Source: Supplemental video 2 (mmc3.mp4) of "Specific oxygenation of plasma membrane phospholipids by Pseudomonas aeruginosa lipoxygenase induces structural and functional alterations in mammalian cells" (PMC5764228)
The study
The authors add purified recombinant lipoxygenase (PA-LOX), an enzyme that oxygenates polyunsaturated fatty acids, to human red blood cells and to cultured human lung epithelial cells (A549), and examine the membrane lipids and the state of the cells.

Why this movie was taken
It is one of four control wells, to be compared with four wells given 250 µg/ml PA-LOX. Pre-confluent A549 cells in a glass-bottom 8-well slide received an equal volume of PBS instead of enzyme. Transmitted light DIC, 20× objective, 488 nm laser, one randomly selected spot per well; single panel, no fluorescent marker. One image before addition, then every 5 min for the first hour, then every 15 min, about 16 h in total, so the time step changes during the movie. No clock or scale bar seen; scale not given.

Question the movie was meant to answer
How do the structure and behaviour of A549 cells develop over about 16 h without the enzyme, as a baseline for treated wells?

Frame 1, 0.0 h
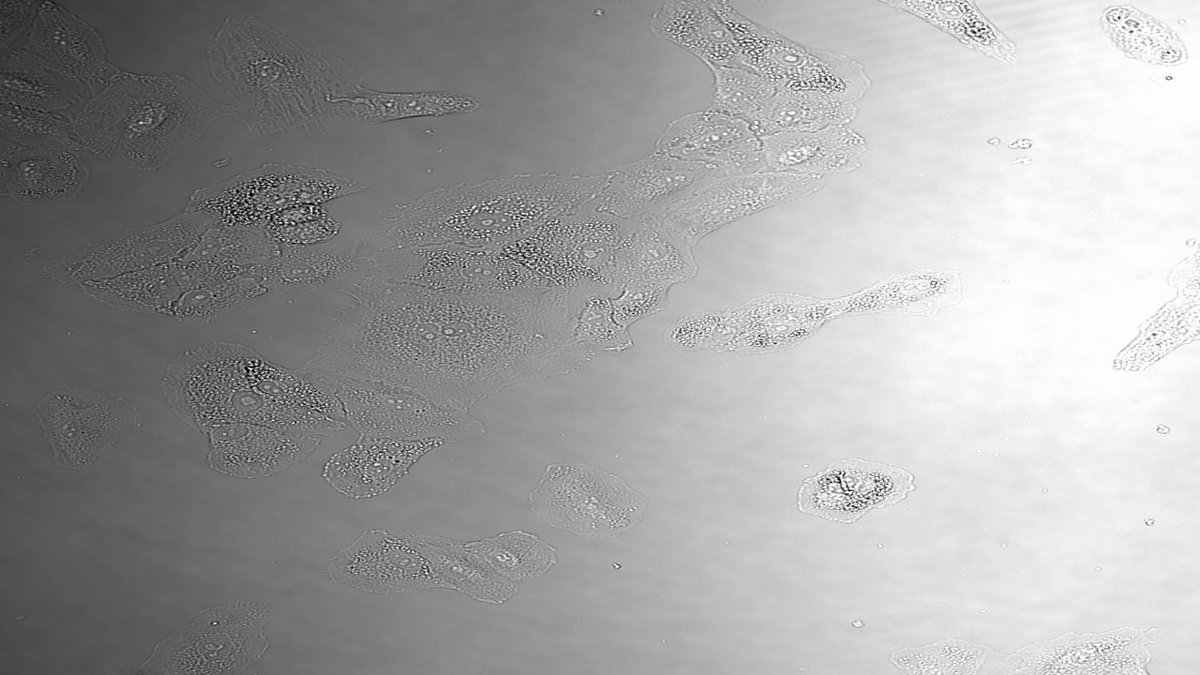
These are A549 cells, a human lung adenocarcinoma line with some alveolar type II character, attached to glass and growing below confluence. Each cell adheres through integrins and pushes out thin, actin-driven lamellipodia; neighbours hold together in loose epithelial islands, while single cells can crawl into free space. The plasma membrane, rich in phospholipids that carry polyunsaturated fatty acids, is what PA-LOX could oxygenate in the treated wells. This well receives only PBS, so it asks how far spreading, migration, division and spontaneous death go without enzyme.

Before addition the population looks healthy and well attached. Most cells are flat, with nuclei and nucleoli visible, and several have a broad, thin margin free of granules, as around the isolated cell in the close-up, which fits active lamellipodia, though one frame cannot show movement. Elongated cells with a wide end and a narrow end are probably polarised for migration. Dense granules crowd around many nuclei; in A549 these are probably lipid droplets, lysosomes and lamellar body-like vesicles, but DIC cannot tell them apart. Granule load differs between neighbours, so heterogeneity is part of the baseline. I see no clearly rounded mitotic cell and no obvious blebbing, and plenty of bare glass remains for growth and migration.

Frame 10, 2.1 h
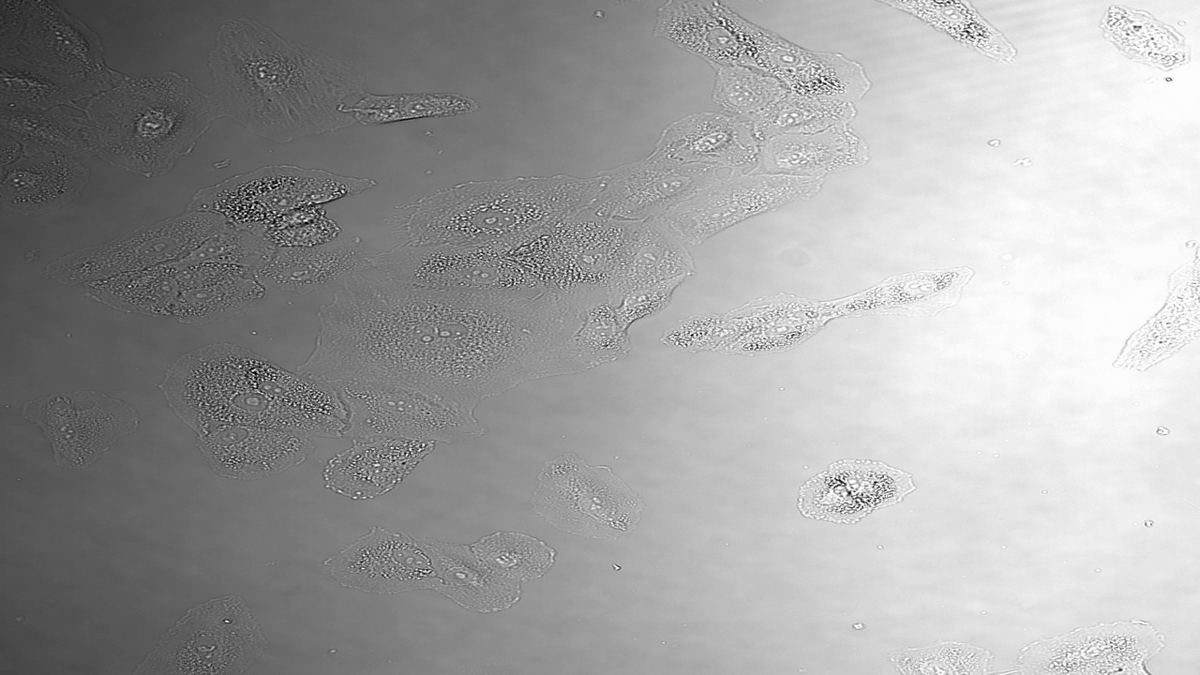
PBS addition leaves the A549 cells adherent and well spread, and so far they mostly remodel their edges rather than travel. Images come every 5 min here, so this frame is probably only about 45 min after the start, although the evenly spaced label reads 2.1 h. The isolated granule-rich cell keeps a thin margin all round, whose contour shifts slightly while its granules rearrange, yet the cell stays in place. Probably actin-driven protrusion and retraction nearly balance on every side, so no single front wins. The elongated pair also remains joined by a narrow neck, with only small advances of the thin margins at its ends. Elongated shape alone has not predicted movement, though the time is short for a test of polarity.

At the free edge of the central island, a ruffled cell has become smoother and more spread, and neighbours keep their contacts. One cell in the upper-left group looks more compact and contrasty around its nucleus, possibly early rounding, but its periphery is still flat. I see no completed division, blebbing or detachment, so handling and PBS caused no obvious acute damage.

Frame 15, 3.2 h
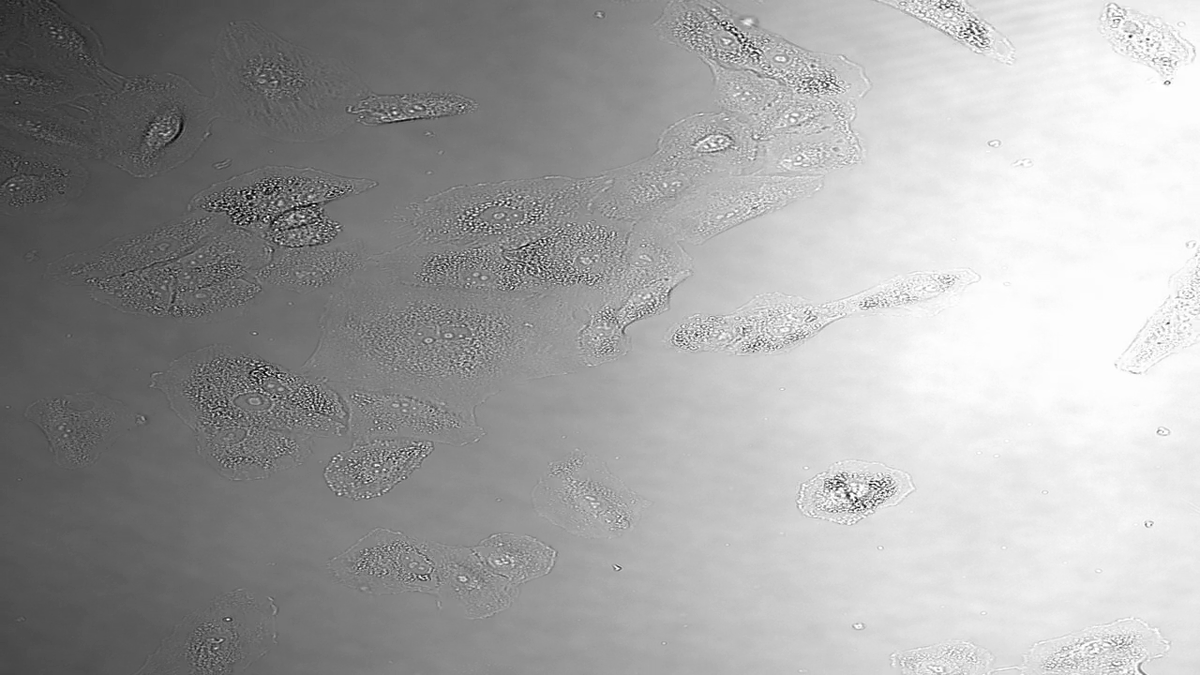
The A549 cells still mostly rework their edges and shape without net travel, but one cell in the upper-left group is progressively gathering its body. The compact cell flagged earlier becomes a taller, steep-sided oval around its nucleus, while a thin flat skirt still surrounds it. Most of this interval was imaged every 5 min, so the rise takes probably about half an hour rather than the hour the labels suggest. Because it builds steadily, it is probably actomyosin contraction with partial loosening of adhesions. That could be early mitotic rounding, but local contraction or stress would look similar, and DIC shows no condensed chromosomes that would decide it. A cell in the upper central island also looks somewhat thicker around its nucleus.

Elsewhere, protrusion and retraction alternate. The tapered cell at the right edge repeatedly narrows and spreads its tip without clear advance, and the isolated granule-rich cell stays put, supporting balanced edge activity. The elongated pair keeps its neck and shifts only slightly. I see no completed division, blebbing or detachment.

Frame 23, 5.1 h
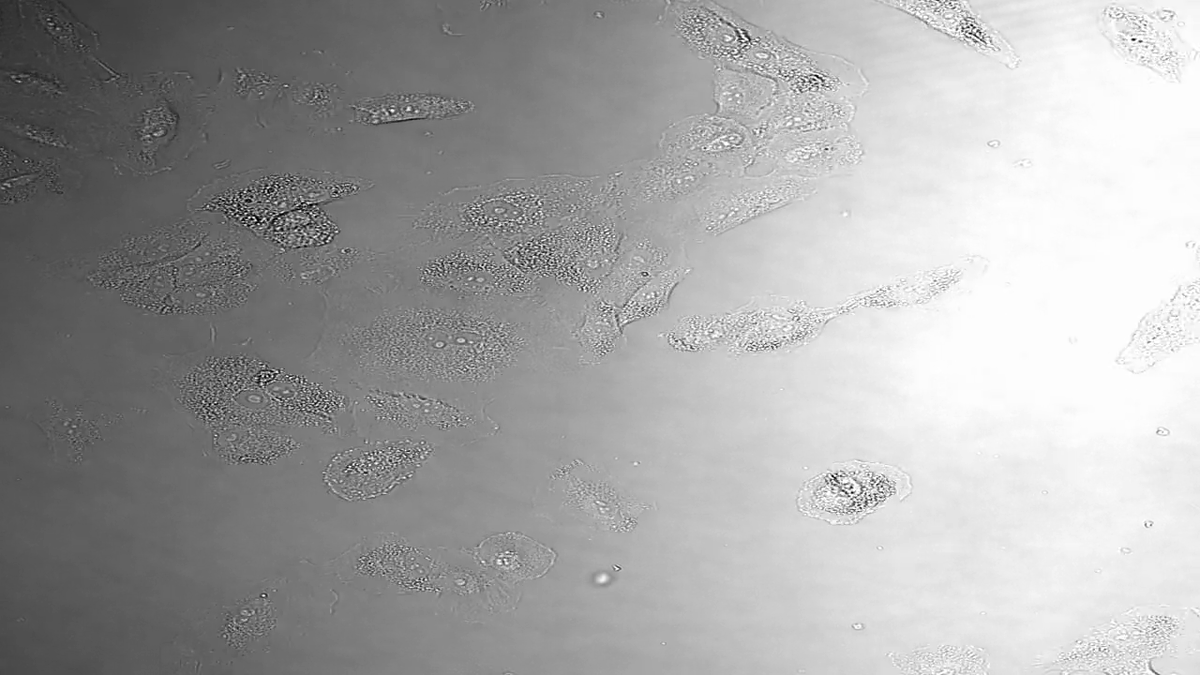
A cell in the upper-left group completes the first division of this baseline. It is flat at 3.9 h, draws in its margin at 4.2 h, and at 4.4 h is a tall body with tapering, still-attached ends and a faint internal bar that may be aligned chromosomes. At 4.6 h two compact bodies are joined at a narrow waist, so cytokinesis follows the onset of rounding by only about half an hour; by 4.9 h two granular daughters are already flat. This fits actomyosin-driven mitotic rounding, closure of an actomyosin ring, and integrin-based re-adhesion of the daughters.

Its compact neighbour, which I suspected of early mitosis, instead lowers from about 3.5–3.9 h and stays a single, still somewhat thick cell. Its gathering was therefore more likely a partly reversible contraction than a step into division.

The elongated pair stays joined through a thinner neck, and its outer cell renews a thin protrusion at the tip after 4.9 h. The granule-rich cell remains in place, while a cell near the lower left has drawn in its body and shifted slightly toward the nearby group. I see no clear death among the attached cells.

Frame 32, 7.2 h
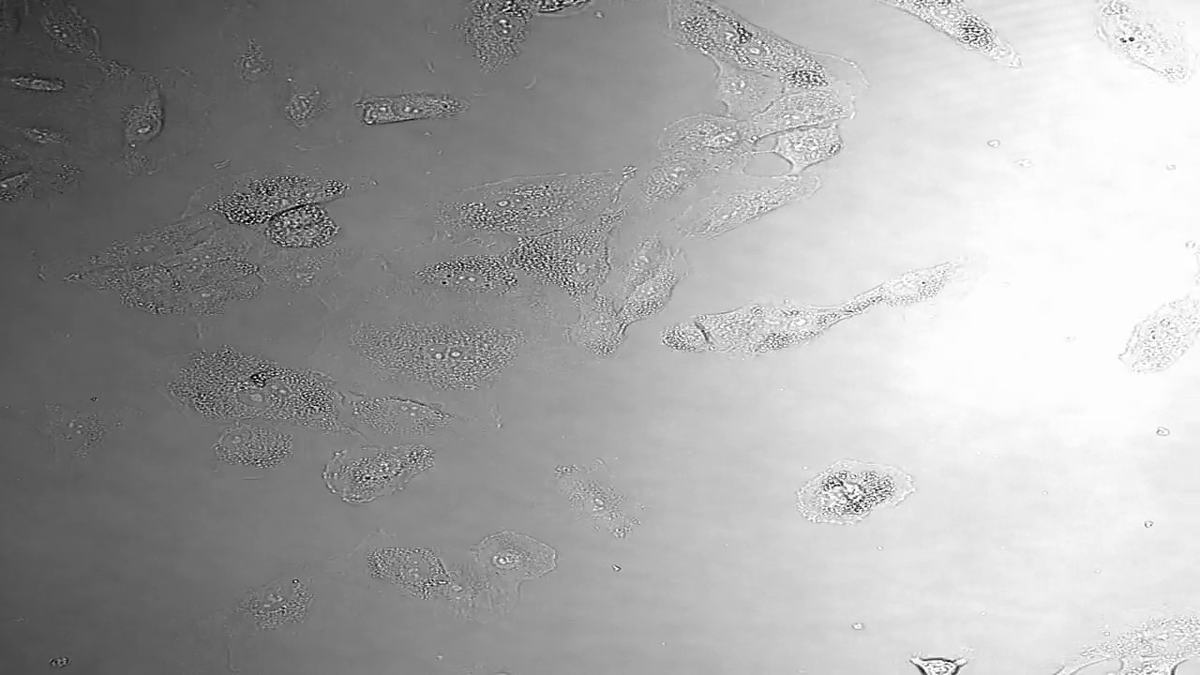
The A549 population keeps cycling without enzyme: a second cell divides, at the inner end of the elongated pair. By 5.8 h this end has gathered into a smooth oval body, and at 6.0 h bar-like internal detail fits aligned or separating chromosomes. At 6.3 h two tight spheres lie joined, which is cytokinesis; by 6.5 h they are re-spreading, and at 7.2 h a sharp boundary sets off the small end daughter. The "pair" therefore included a third cell before this division.

The daughters of the earlier division in the upper-left group have flattened and moved apart, so they have readhered. At the lower margin, a flat cell has contracted by 6.7 h into a compact body with taut corners, which could be mitotic rounding or stress; the field cuts it off. In the upper central island, a cell has drawn into a thick angular body by 7.2 h, and the small gap beside it widens with concave edges. Its contraction, perhaps the start of mitosis, is probably pulling against the adhesions that remain.

A granule-rich cell has crawled in from above, while the isolated one stays put. I see no clear death.

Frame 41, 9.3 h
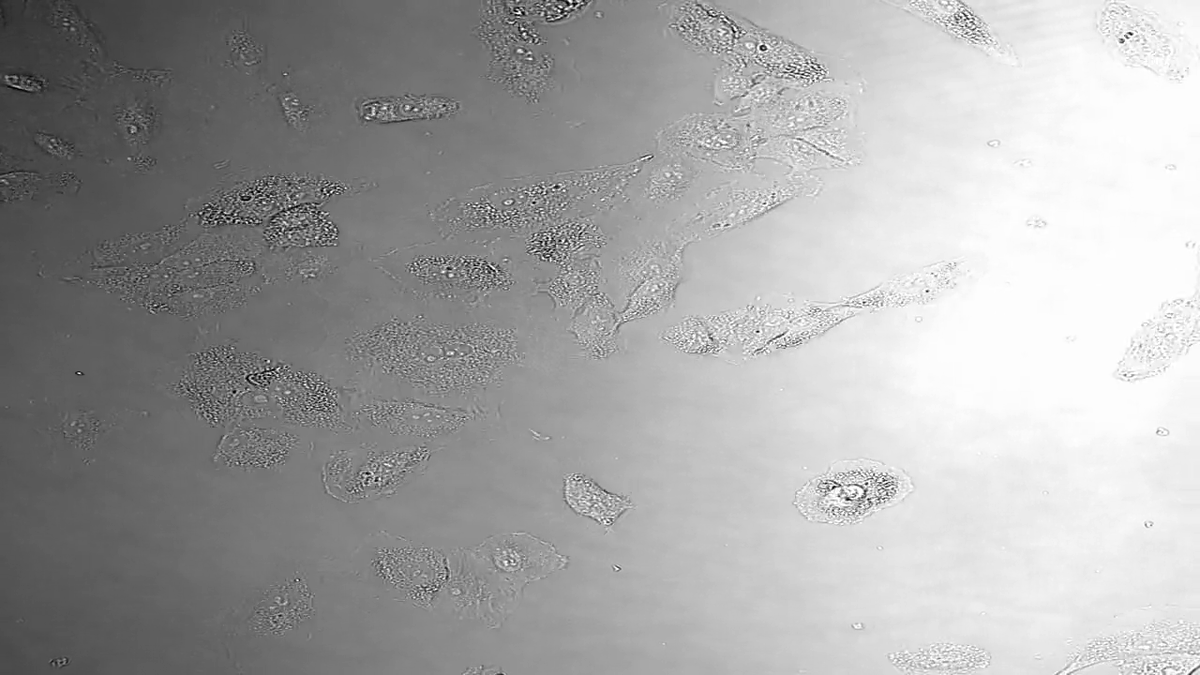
Three A549 cells in and beside the central islands divide within about two hours, so PBS-treated cells are still proliferating. The clearest is in the upper island: a flat cell gathers by 8.3 h, is taut and nearly round at 8.6 h, forms two joined spheres at 8.8 h, and by 9.3 h two small flat daughters have probably re-adhered. This is fast actomyosin rounding and cytokinesis, then slower integrin-based spreading.

The angular cell beside the gap rounds at 7.4 h, is cleaved into two bodies by 7.7 h, and by 7.9 h its daughters share a boundary; as they spread, the gap shrinks and is nearly closed by 9.3 h. Mitotic rounding probably widened the gap and re-spreading closes it. A granule-rich cell lower down contracts from 7.9 h and splits by 8.6 h, one daughter looking more granular, perhaps from uneven organelle sharing.

The taut cell at the lower margin has flattened by 7.4 h, which argues against death, although a division partly outside the field cannot be excluded. A small isolated cell has just contracted at 9.3 h, possibly entering mitosis.

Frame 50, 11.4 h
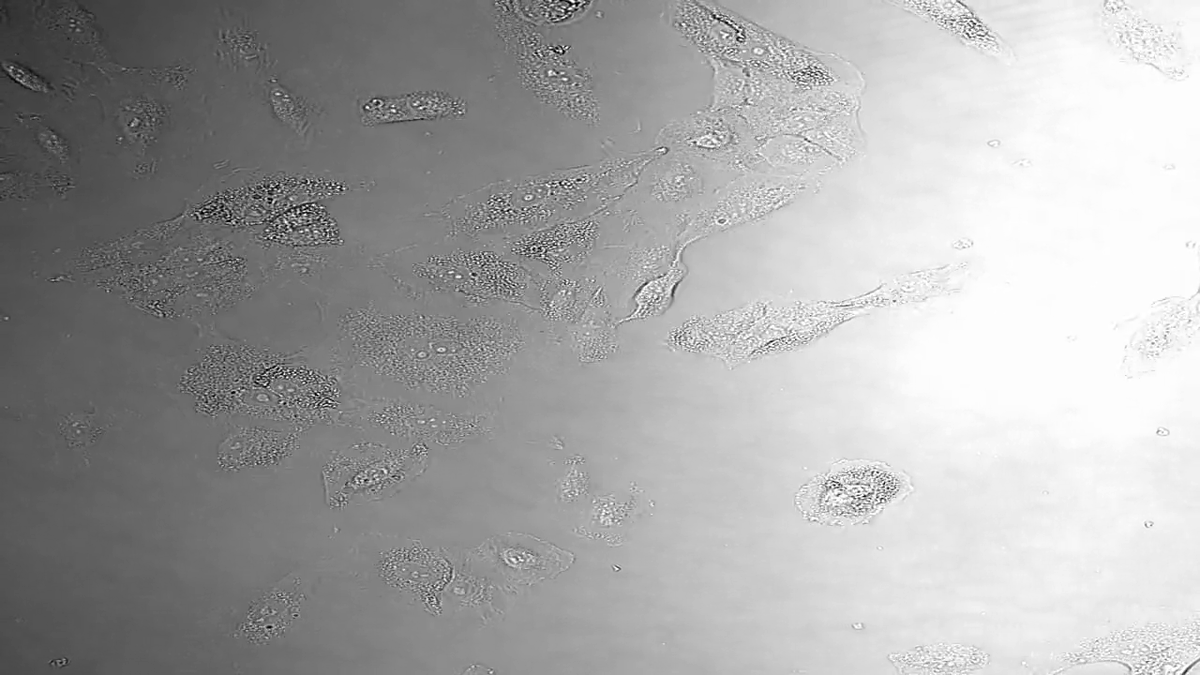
The small isolated A549 cell confirms its suspected mitosis and gives this baseline its clearest cytokinesis. By 9.7 h it is a tall, steep-sided body with a central waist, where an actomyosin ring is probably constricting. By 10.0 h two angular daughters are joined only by a thin bridge. They flatten quickly, still linked at 10.2 h, and by 11.4 h lie apart as thin, spread cells. Furrowing thus takes well under an hour, while re-spreading and separation take longer, probably because adhesions must be rebuilt and the bridge cut.

At the free edge of the central island, a cell narrows progressively into a thick spindle, tethered to its neighbour by a taut strand along a concave margin. This is probably actomyosin tension between remaining adhesions, though early mitotic rounding is possible. Just inward, a granule-rich cell broadens and shifts until it meets the island. The isolated granule-rich cell stays put, and I see no clear death.

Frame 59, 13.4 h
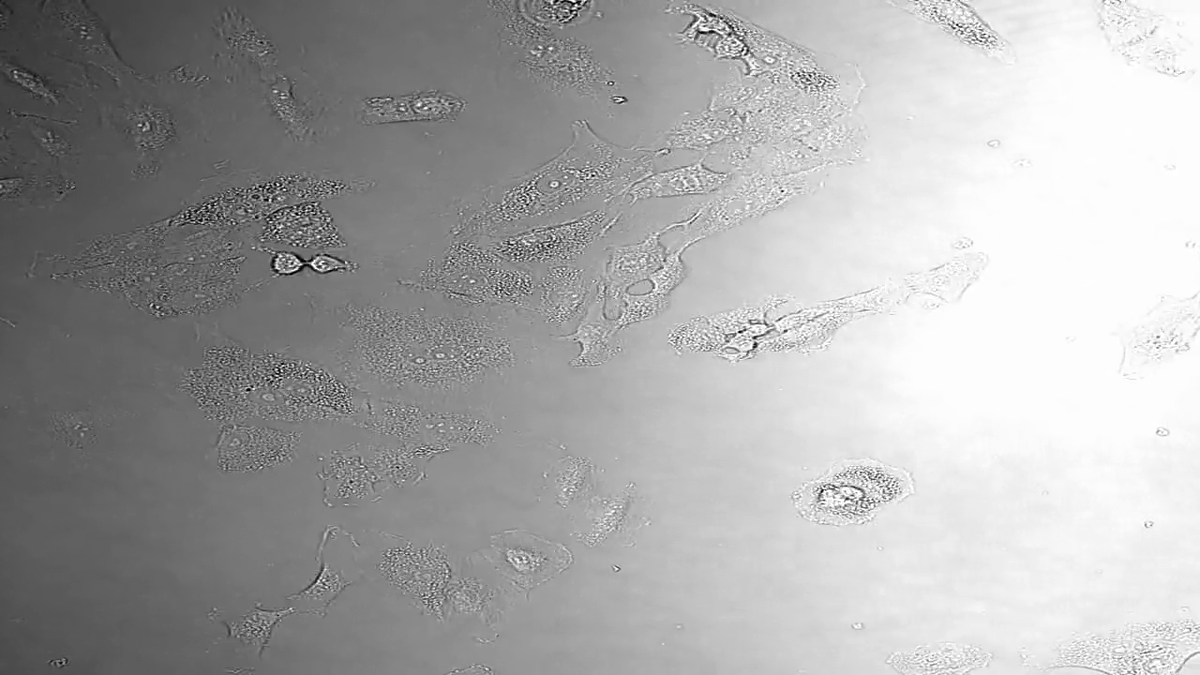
The A549 population goes through a burst of division: six cells pinch in two, a seventh is in late cytokinesis at 13.4 h, and two more are in or just past mitosis. In other A549 cultures the mean time between divisions is about 21 h and divisions follow Poisson statistics (PMC4964947), so this could be chance as well as partial synchrony.

The tethered spindle cell settles my earlier doubt: its narrowing led into mitosis. It is two tight spheres at 12.1 h and two re-spreading daughters by 12.5 h. The outer cell of the elongated chain divides at the same time. Both pairs separate along the mother's long axis, between remaining attachments, which in HeLa cells help orient the spindle (PMC4910015). A lower-left cell keeps a long tail while rounding, pinches by 13.0 h, and leaves daughters joined by a thin bridge.

The mid-chain cell is two joined spheres at 13.2 h and ragged daughters at 13.4 h. A cell beside the granule-rich group on the left is the one in late cytokinesis; the cell atop the upper island is ragged, probably re-spreading after division; and a central-island cell has just gathered, with bars across it that may be chromosomes. The isolated granule-rich cell stays undivided, and I see no clear death.

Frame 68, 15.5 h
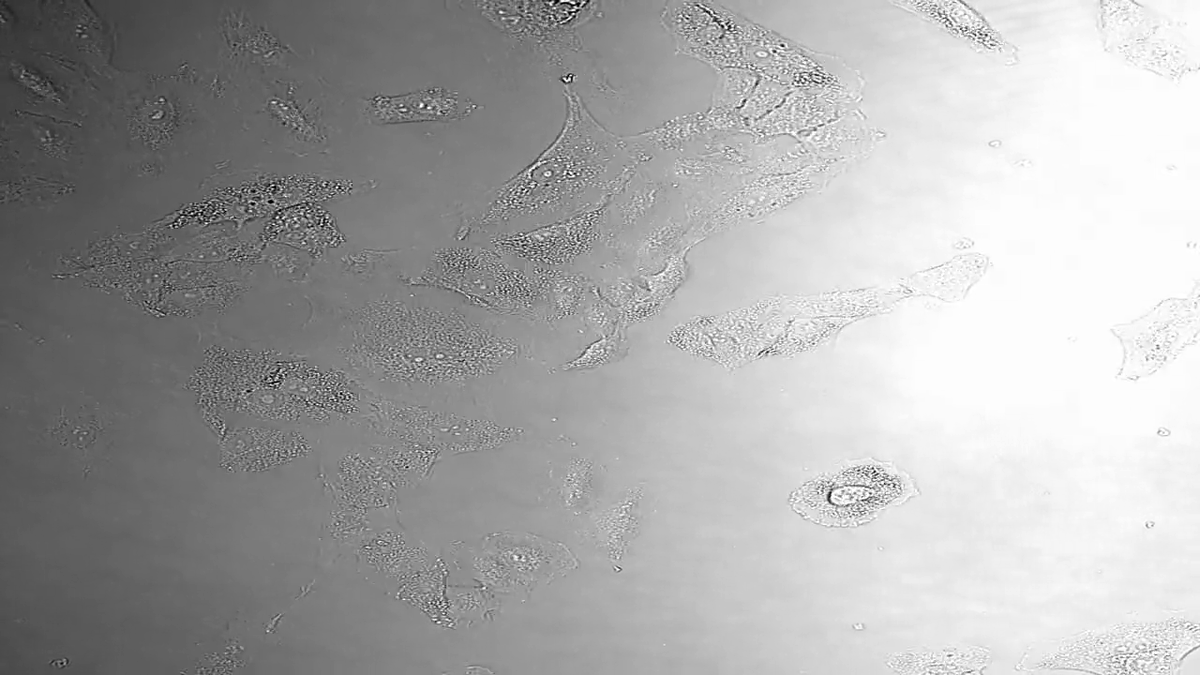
The A549 population is still dividing near the end of the PBS control, with five cells splitting in about two hours. The gathered central-island cell is two re-spreading daughters by 13.7 h. In the upper island a flat cell gathers by 14.1 h, is tight with taut corners at 14.4 h, and by 14.6 h is two joined spheres held by long retraction fibres. At the island's lower tip another cell rounds by 14.4 h and splits by 14.6 h. In the lower group a granule-rich cell contracts by 14.1 h and is two bodies at 14.4 h; its neighbour splits at 15.3 h and is nearly flat by 15.5 h. The ragged cells from 13.4 h have also re-spread, supporting my post-division reading.

The lower-left daughters part by 13.9 h and move in opposite directions, so traction probably helped break their link. One joins the group above, drawing out a long trailing tail by 14.1 h; the tail tears off it by 14.4 h and stays on the glass, probably because its adhesions held longer than the tail itself.

The granule-rich cell that entered from above has turned back and nearly left the field. Small gaps in the central island largely close as neighbours spread. The isolated granule-rich cell stays undivided and in place, and I see no clear death.

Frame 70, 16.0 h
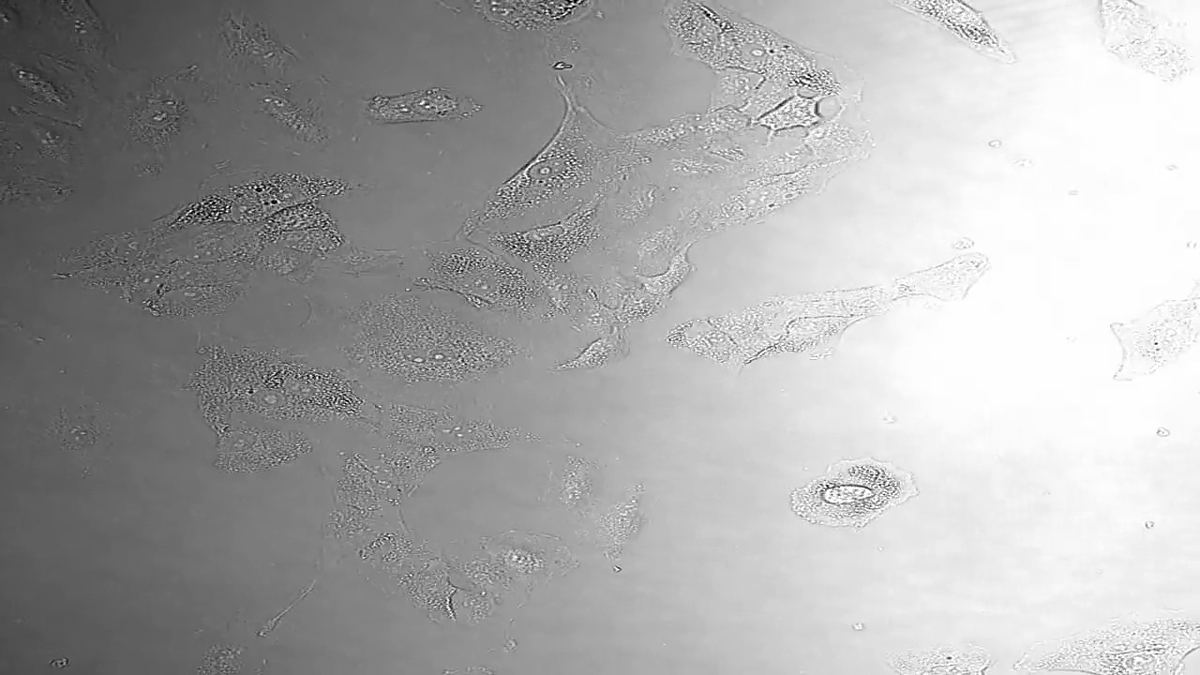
The PBS-treated A549 population reaches the end of the recording, about 15–16 h, still attached and active, with one more cell probably preparing to divide. In the upper island, a cell that was flat at 15.5 h begins to gather within about 15 min and by 16.0 h is a thick, angular body held by taut corners. A smooth, rounded clear area has opened beside it, more likely a gap left as it pulls away from its neighbours than a bleb. Earlier cells with this look usually went on to divide, but gathering alone has also been reversible, so mitosis is not yet proven.

Elsewhere, change is slow. In the elongated chain, the border between cells sharpens and one cell pushes out a small point. The tail shed near the lower group still lies on the glass, thin and broken, attached to neither daughter. The isolated granule-rich cell is still undivided and in place.

Without enzyme, then, the baseline is repeated division, edge remodelling, local migration and no clear death; sustained rounding, blebbing or detachment in treated wells would depart from it.

